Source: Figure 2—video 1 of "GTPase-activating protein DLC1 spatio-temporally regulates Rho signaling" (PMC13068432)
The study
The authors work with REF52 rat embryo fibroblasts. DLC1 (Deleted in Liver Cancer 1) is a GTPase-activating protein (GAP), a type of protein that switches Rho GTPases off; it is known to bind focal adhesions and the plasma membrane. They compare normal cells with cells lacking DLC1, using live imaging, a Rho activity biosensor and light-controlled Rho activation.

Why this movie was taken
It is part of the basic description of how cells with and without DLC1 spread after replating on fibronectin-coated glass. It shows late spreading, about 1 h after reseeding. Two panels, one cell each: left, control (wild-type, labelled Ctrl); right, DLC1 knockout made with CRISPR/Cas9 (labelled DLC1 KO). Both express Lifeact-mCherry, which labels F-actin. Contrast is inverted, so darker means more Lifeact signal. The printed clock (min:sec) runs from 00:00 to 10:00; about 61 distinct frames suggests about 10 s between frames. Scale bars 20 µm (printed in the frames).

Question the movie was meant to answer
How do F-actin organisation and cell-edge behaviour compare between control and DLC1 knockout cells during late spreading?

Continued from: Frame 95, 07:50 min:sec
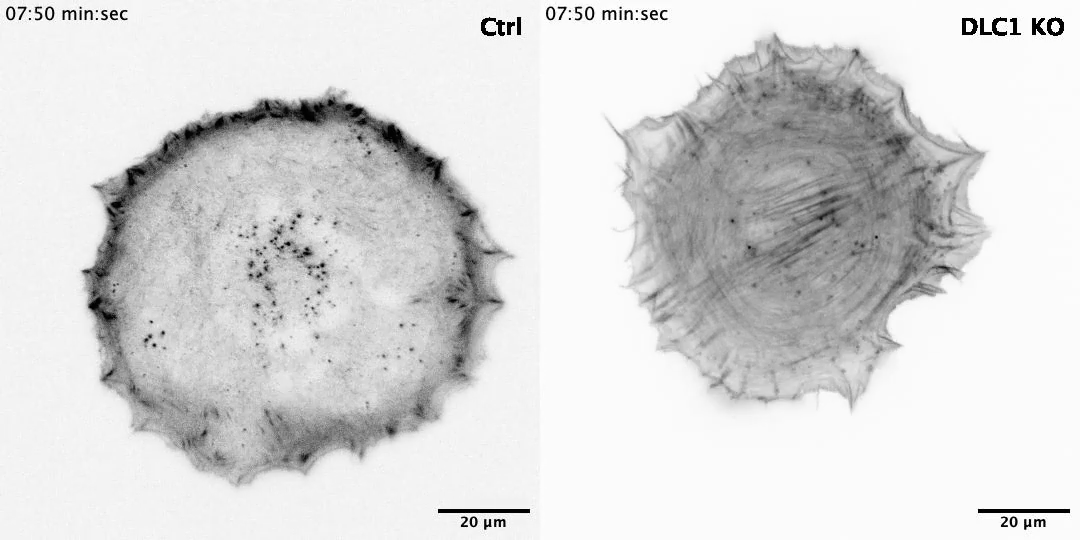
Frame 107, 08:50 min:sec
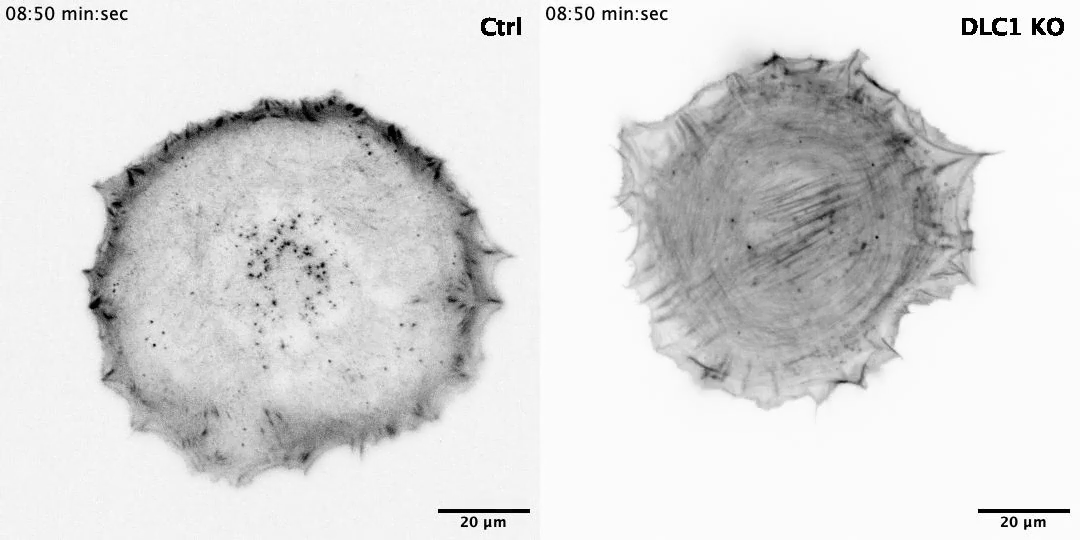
The knockout cell is refilling some hollows while folding up other parts of its rim. Thin, jagged lamella spreads about 3-4 µm into the deep, smooth hollow on its lower flank from 08:10, so tensed edge there can resume protruding, probably by branched actin assembly. The neighbouring corner at the far end does the opposite: its point is lost by 08:10, and the margin draws in roughly 4-5 µm and condenses into a dense, angular fold that flattens to a strip by 08:50. At the end lobe, a hazy fold juts out by 08:30, then drops back onto the margin within 20 s, as expected of a ruffle lifting off the glass. The pointed corner facing away from the control lengthens into a spike about 4 µm longer. The central bundles and arcs hold.

The control keeps its anchors and central puncta, while its overall Lifeact signal falls by about a tenth. One small outlying group near its lower edge dims more than this, by about a fifth relative to its surroundings, though several of its puncta stay visible, and a faint new cluster appears on the opposite lower flank. Puncta far from the centre thus turn over faster than the central ones.

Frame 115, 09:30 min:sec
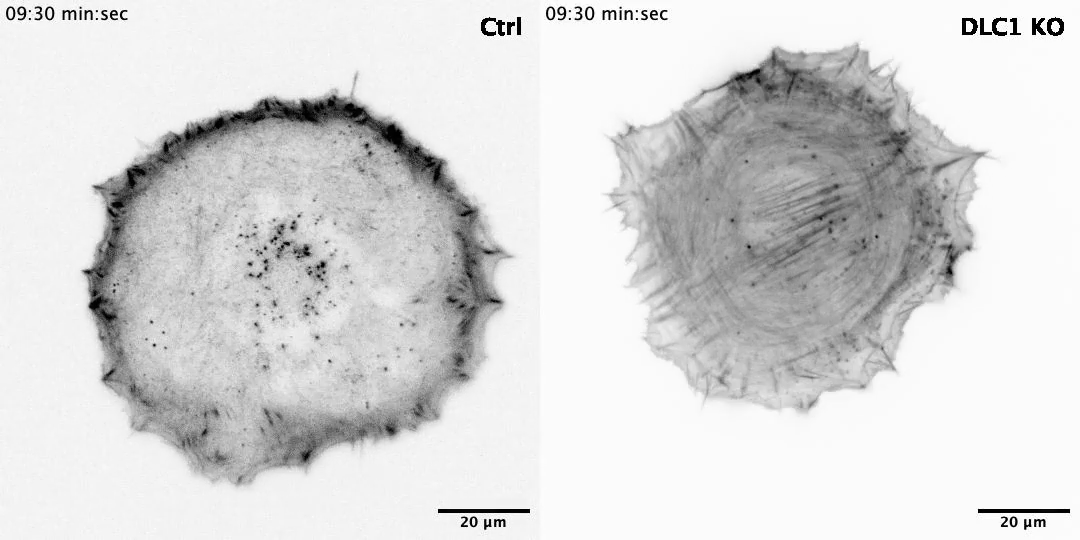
The knockout cell is running opposite edge phases side by side. On the upper part of the side facing away from the control, the dense, smooth margin between the end lobe and the pointed corner loosens by 09:00, and a thin, jagged sheet fills this bay, probably through branched actin assembly. The sheet catches up with the corner as its long tip shortens by 2-3 µm. At the far end, the angular fold's strip disperses by 09:10 into pale rim.

Beside the old recoil site, the opposite occurs: a spiked corner darkens at 09:10 and draws in to a compact knot by 09:30, with haze beyond it at 09:20 suggesting lifted membrane. Actin also gathers behind the end lobe's margin while pale rim remains outside. The arcs and central bundles persist.

The control keeps its anchors and main puncta clusters, but gains a thin process about 6 µm long. Its outer part appears first, apparently detached at 09:00, so it may have settled into focus rather than grown steadily from the edge.

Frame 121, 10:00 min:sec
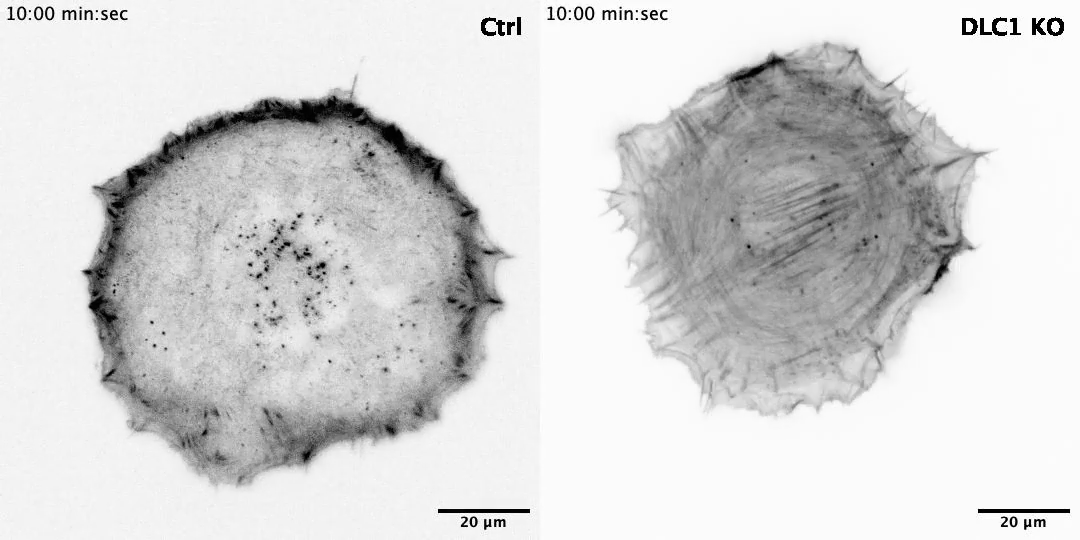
The knockout cell ends the movie still cycling its rim. Below the pointed corner, ragged edge bulges out at 09:40, then is drawn in about 3 µm by 09:50 to a smooth inward curve ending at a sharp point beside the knot. That point stays put while the edge draws in on both sides, so some attachments probably hold while membrane between them yields. The knot stretches into a dense marginal strip about 10 µm long, with haze beyond it suggesting folded membrane. A similar strip condenses at the end lobe, whereas ragged rim fills out at the far end.

The cycling has nevertheless yielded about 13% more area in ten minutes, mostly at the far end, the lower flank and the side facing away from the control; this cell is still spreading. Its outer arcs have crept inward by 2–3 µm, as transverse arcs do in other cells (PMC4714978), so a slow, probably myosin-driven, flow runs beneath the fast rim. The central bundles remain but are fainter.

The control gains only about 1%, keeps its anchors, band and main puncta, and shows no such flow, though its lower edge has drawn in by 1–2 µm. In this pair, losing DLC1 therefore accompanies abundant internal bundles and a margin that keeps only part of what it protrudes. Excess Rho with weakened or mistimed adhesion is plausible, but neither is measured here.

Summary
Spreading fibroblasts push their edge out with new actin and keep the gain only where adhesions couple actin to the glass; Rho-driven contraction loads those adhesions. The control works like a well-anchored, nearly fully spread cell: its peripheral band, most anchor points and central actin puncta last all ten minutes, and its area changes by about 1%. Its edge changes are small: a tuft (from 04:20) that becomes a pointed sheet, a ruffle (07:50), a thin process (09:00–10:00), and a lower edge that draws in 1–2 µm as its scallops flatten. Its Lifeact signal rises and falls by about a third across the whole cell, peaking near 02:30 and 07:00; the change is nearly uniform, so focus or illumination is as likely as an actin pulse.

The DLC1 knockout cell's thin rim cycles. Edge collapses into dense actin (01:30) and reopens (02:00); sheets fill gaps between spikes (03:00, 05:20). One corner recoils about 5 µm within 10 s (05:40) and reopens by 06:30. Further folds form and disperse until 10:00, yet the cell gains about 13% in area, so it is still spreading. Beneath this, concentric arcs creep inward at about 0.2–0.3 µm/min, and the central bundles persist but fade, mostly before 05:00.

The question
The movie answers this clearly for these two cells, but only partly for the genotypes, because it shows one cell each. The control concentrates F-actin in a peripheral band, with few thick internal fibres and a mostly stable, scalloped edge (00:00 against 10:00). The knockout has abundant arcs and central bundles (00:00) and a thin, spiky rim that repeatedly protrudes, folds and withdraws within tens of seconds (01:30–02:00, 05:30–06:30, 09:30–10:00); per length of edge it turns over about 2.7 times as much area as the control. Losing DLC1 therefore accompanies more internal bundling and protrusion that is only partly kept.

The study's companion movies make the bundling the firmer finding: knockout cells have a denser actin interior in both, whereas in the late-spreading pair with the RhoA sensor both edges protrude and the control advances too. That sensor reads higher in the knockout, mainly in the cell interior (about 2.1–2.2 against 1.7–1.9) and only slightly at the rim. Excess Rho thus fits the internal bundles; the cause of the restless rim stays open, since Rho, myosin and adhesions are unlabelled here and there is no rescue.

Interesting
1. The control's central puncta last ten minutes in rows and rings, while outlying groups change; the knockout has only sparse puncta. DLC1 may permit podosome-like structures, but the companion controls lack such a field, so it may be particular to this cell. Confidence is high for the difference in this pair, low for their identity or link to DLC1. Test: stain cortactin, Tks5 and vinculin, assay matrix degradation, re-express DLC1, in many cells.

2. Knockout edge folds at recurring sites, and the fastest recoil, about 30 µm/min, is roughly a hundred times faster than the same cell's arc flow. Weak attachments may release under tension. Confidence is moderate. Test: image paxillin with a membrane marker, using TIRF or interference reflection, with and without mild ROCK or myosin inhibition.

3. The knockout's central bundles fade as arcs flow inward toward them. In other cells inflowing arcs fuse into thicker contractile bundles (PMC4714978), so fading here is unexpected and suggests bundles are dismantled faster than arcs supply them, despite presumed excess Rho. Confidence is low to moderate, since focus drift could contribute, although the fading exceeds the general dimming. Test: image longer in z-stacks with labelled myosin II and photoactivatable actin, in many cells.

